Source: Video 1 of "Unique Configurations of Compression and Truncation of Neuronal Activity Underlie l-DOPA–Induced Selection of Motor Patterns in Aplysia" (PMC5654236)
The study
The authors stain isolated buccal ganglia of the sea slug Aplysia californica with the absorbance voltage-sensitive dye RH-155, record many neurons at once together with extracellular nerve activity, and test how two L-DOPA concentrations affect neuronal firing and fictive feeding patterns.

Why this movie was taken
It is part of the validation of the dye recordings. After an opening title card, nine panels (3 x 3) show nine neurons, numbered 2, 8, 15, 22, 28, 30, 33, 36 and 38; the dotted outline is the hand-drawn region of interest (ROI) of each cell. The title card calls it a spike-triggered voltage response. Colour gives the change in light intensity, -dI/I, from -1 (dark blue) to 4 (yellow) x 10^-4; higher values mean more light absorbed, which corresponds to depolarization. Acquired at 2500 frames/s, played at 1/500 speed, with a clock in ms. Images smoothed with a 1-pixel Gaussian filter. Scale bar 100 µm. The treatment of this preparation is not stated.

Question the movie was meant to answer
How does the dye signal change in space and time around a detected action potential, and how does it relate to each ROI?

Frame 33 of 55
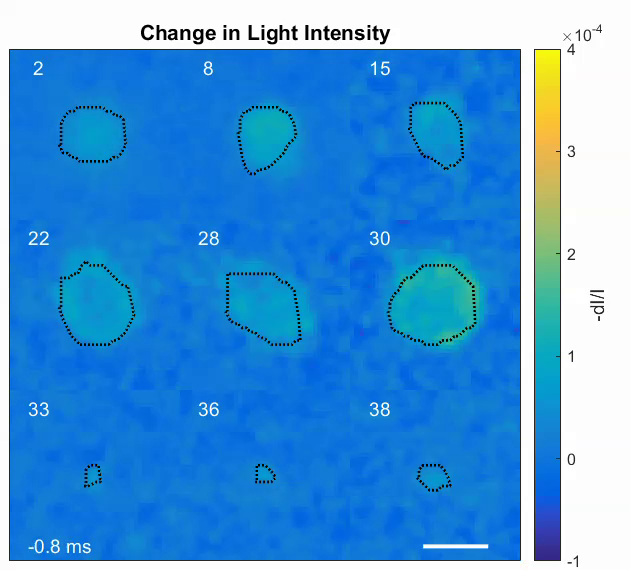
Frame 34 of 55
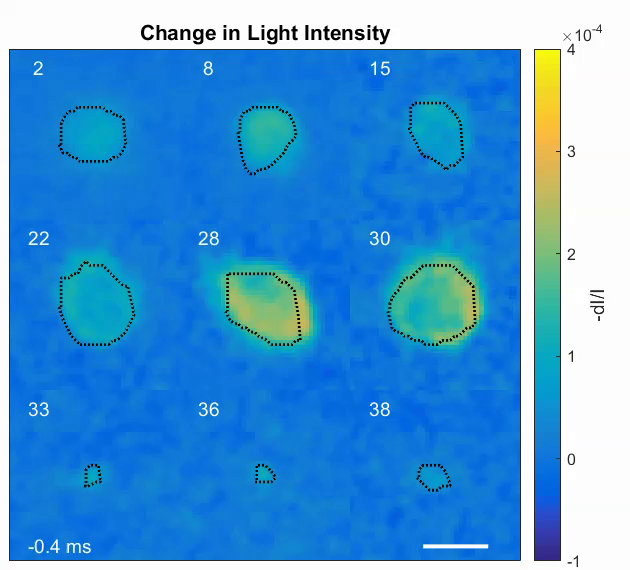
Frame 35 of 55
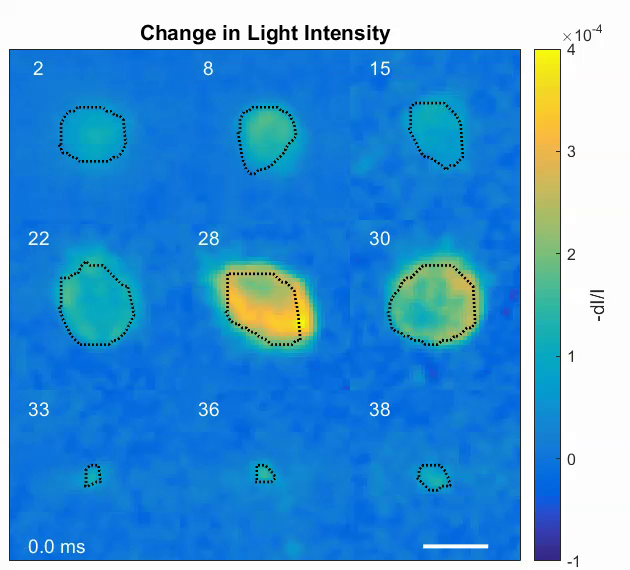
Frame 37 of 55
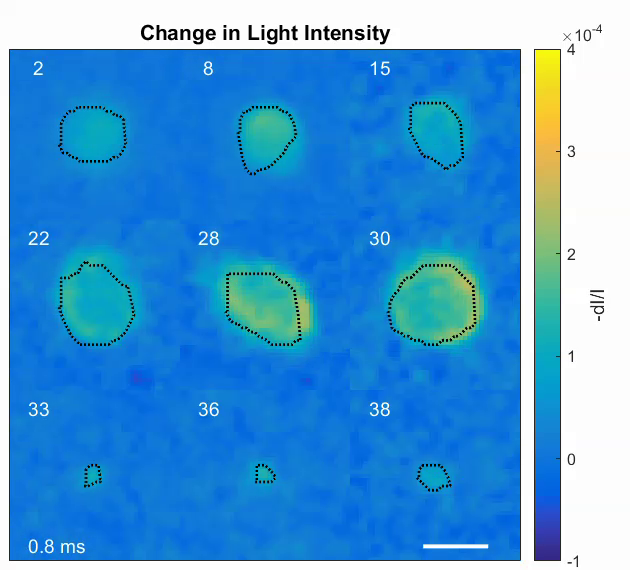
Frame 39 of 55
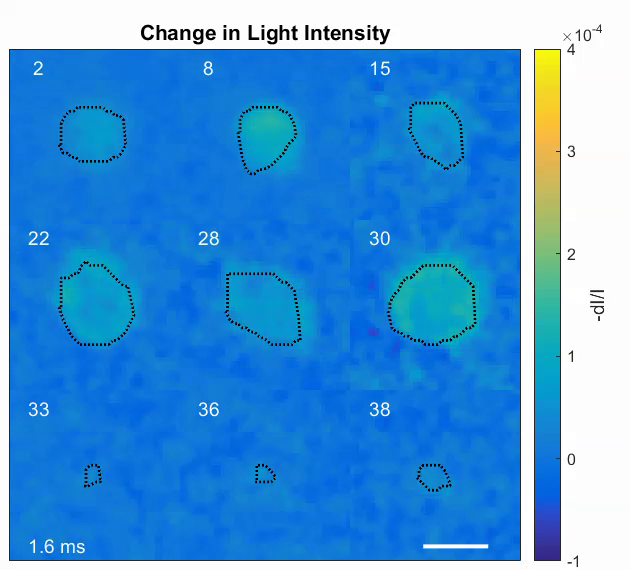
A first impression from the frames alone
Neuron 30's strong margin leads both the rise and the fall, ending negative while the far side stays near zero. Seen: from -0.8 ms the soma is strongest along one margin. By 0.4-0.8 ms the interior has partly caught up. By 1.6 ms the soma is more even, by about 2.4-2.8 ms the remaining positive signal lies in the interior and on the opposite side, and from 3.6-4 ms the margin is negative and keeps deepening. The margin-to-interior ratio therefore falls throughout instead of staying fixed. Established: a soma roughly 130 µm wide should be nearly isopotential, so uneven dye sampling would scale one waveform and would not give two time courses. Inference: either a briefer, earlier spike in an initial axon segment or process lies under that margin, or a slow negative optical signal (tissue movement, swelling, scatter) starts during the spike and adds to a uniform voltage signal. This goes beyond the earlier notes, which treated the positive and negative phases separately.

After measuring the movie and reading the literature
Uneven after-spike signal fits slight tissue movement
In one sea-slug neuron the stronger right edge rises in step with the rest of the cell rather than leading it, but afterwards its signal turns negative while the opposite side stays near zero, which fits an ordinary after-spike undershoot plus a tiny image shift that is also seen around the cell, although the quiet centre remains unexplained.

The tests that would settle the cause (raw data, a non-absorbed wavelength, random-time triggers, an axon fill) cannot be run here. The observation concerns one cell, neuron 30, whose map the paper's Fig. 2C labels as 65 spikes.

Half of the first reader's claim survives. During the rise the soma behaves as one electrical compartment. The right margin is about 1.35-1.4 times the core but reaches half-height at the same moment: difference 0.012 ms, 95% -0.015 to 0.040. The apparent lead is probably a larger signal crossing a colour step first. From 1.2 ms the curves separate: the margin reaches half-fall 0.23 ms before the core, though not clearly before the left side, and by 6.4-8 ms lies 0.51e-4 below both. Two components are needed, with 82% and 13% of the panel's power; the third has 0.5%. The reader was right that unequal sampling of one waveform is not enough.

The second component is not confined to the neuron. It follows borders of neighbouring cells in paired bands, as when a textured image shifts slightly. Outside the ROI, brightness gradients explain the late map beyond shifted controls in 9 of 9 panels. A displacement field fitted only outside predicts the held-out cell in 6 of 9 panels, or 7 of 9 once the spike map is removed; neuron 30 passes both, neurons 2 and 22 fail both. All panels come from one ganglion.

For neuron 30 the predicted movement supplies only a third of the right-left difference. After it is subtracted, however, the late signal is -0.27 of peak on the right and -0.24 on the left (before: -0.29 and -0.13). A single undershoot with the spike's own gain, plus movement, thus fits both sides. It does not fit the core, which stays at -0.11 of peak. About half of the variance near the cell is unexplained.

Whether the movement follows the spike is unresolved. Panels 30 and 28 give some estimates of delayed onset that exclude zero, which weaken further from the cell; panels 8 and 15 mostly ramp from before the peak. An axon under the margin is unlikely without a timing lead, but is not excluded.

The paper plots the uneven peak map and calls late negativity a presumed AHP; in what I read it does not separate margin from core. That dye imaging is sensitive to sub-micrometre ganglion motion is known. What remains is a caution: in these maps, patchy late negativity should not be read wholly as AHP.

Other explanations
1. Spike-locked deformation, swelling or scatter change (about 17%). For: in panel 30 with late-map template at the near border, early slope 0.040 versus later 0.104, difference 0.003 to 0.134 (95%), just excluding zero; panel 28 same measure 0.077 to 0.419. Against: these differences include zero further from the cell (30: -0.071 to 0.063; 28: -0.016 to 0.275) and with the gradient template (30: -0.002 to 0.258); cell 8 ramps before the spike in 4 of 4 estimates and cell 15 in 3 of 4. An isotropic expansion term adds nothing near cell 30 (R2 0.506 to 0.507). Onset is therefore unresolved. A check's onset test is discarded: its regressor forced zero at the peak frames.
2. AHP with the spike's gain as the only cause (about 8%). For: peak map explains the late map well in 28 and 22 (R2 0.65, 0.58) and uniform gain would give -0.21 of the -0.48 E-W difference in 30. Against: in 30 late/peak varies from -0.02 to -0.62 round the rim and near-cell peak-only R2 is 0.14.
3. Axon or initial segment under the right margin (about 5%). For: faster half-fall than core, and the unexplained margin-core difference. Against: no rise or peak lead; a negative that keeps deepening to 8 ms and extends onto other cells' borders. Axon position is unknown.
4. Filtering, baseline subtraction or display (about 5%). A filter on one waveform would keep fixed ratios; floor clipping reduces the E negative.

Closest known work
Nearest: PMC5656430 (opened; Tomina and Wagenaar 2017, leech). Same: voltage-dye imaging is highly sensitive to sub-micrometre motion because edge pixels move, ganglia can move because muscle cells are embedded in the nerve cord, and motion is estimated from shifted reference images, the logic used here. Differs: fluorescence, leech, 100 Hz, behaviour-scale traces. Left as new: only one instance in spike-triggered absorbance maps of Aplysia; no new kind of phenomenon.
PMC6290013 (opened): spike-triggered deformation of about 3 nm in HEK cells following the voltage. Similar nominal size; differs in method, cell and demonstrated time-locking.
PMC7675976 (opened): cell-edge micromotion in transmission video of cardiac cells; estimates about 1 nm edge motion for 3e-4 intensity change.
PMC10296598 (opened) and PMC3398049 (opened): RH-155 work in molluscs; the passages found do not describe this pattern.

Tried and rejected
Rise-time lead: bootstrap, absent. Isotropic expansion: no gain. Onset test with the peak map as regressor: biased, discarded, replaced by a check, which is inconclusive for 30 and 28. Motion as sole cause of the E/W difference: rejected, it supplies about a third. Cell 8's ROI mask failed in a check, so its 'near' values there are unused; a check uses a corrected mask. Shift axes of the nine panels cluster (axial R 0.79, p=0.002), but the panels share tissue and the p value assumes independence, so it is not used as evidence. Colour inversion has a plateau near 0.95, visible in cell 8, so interior values are coarse. Videos 2 and 3 have no usable pixel data.

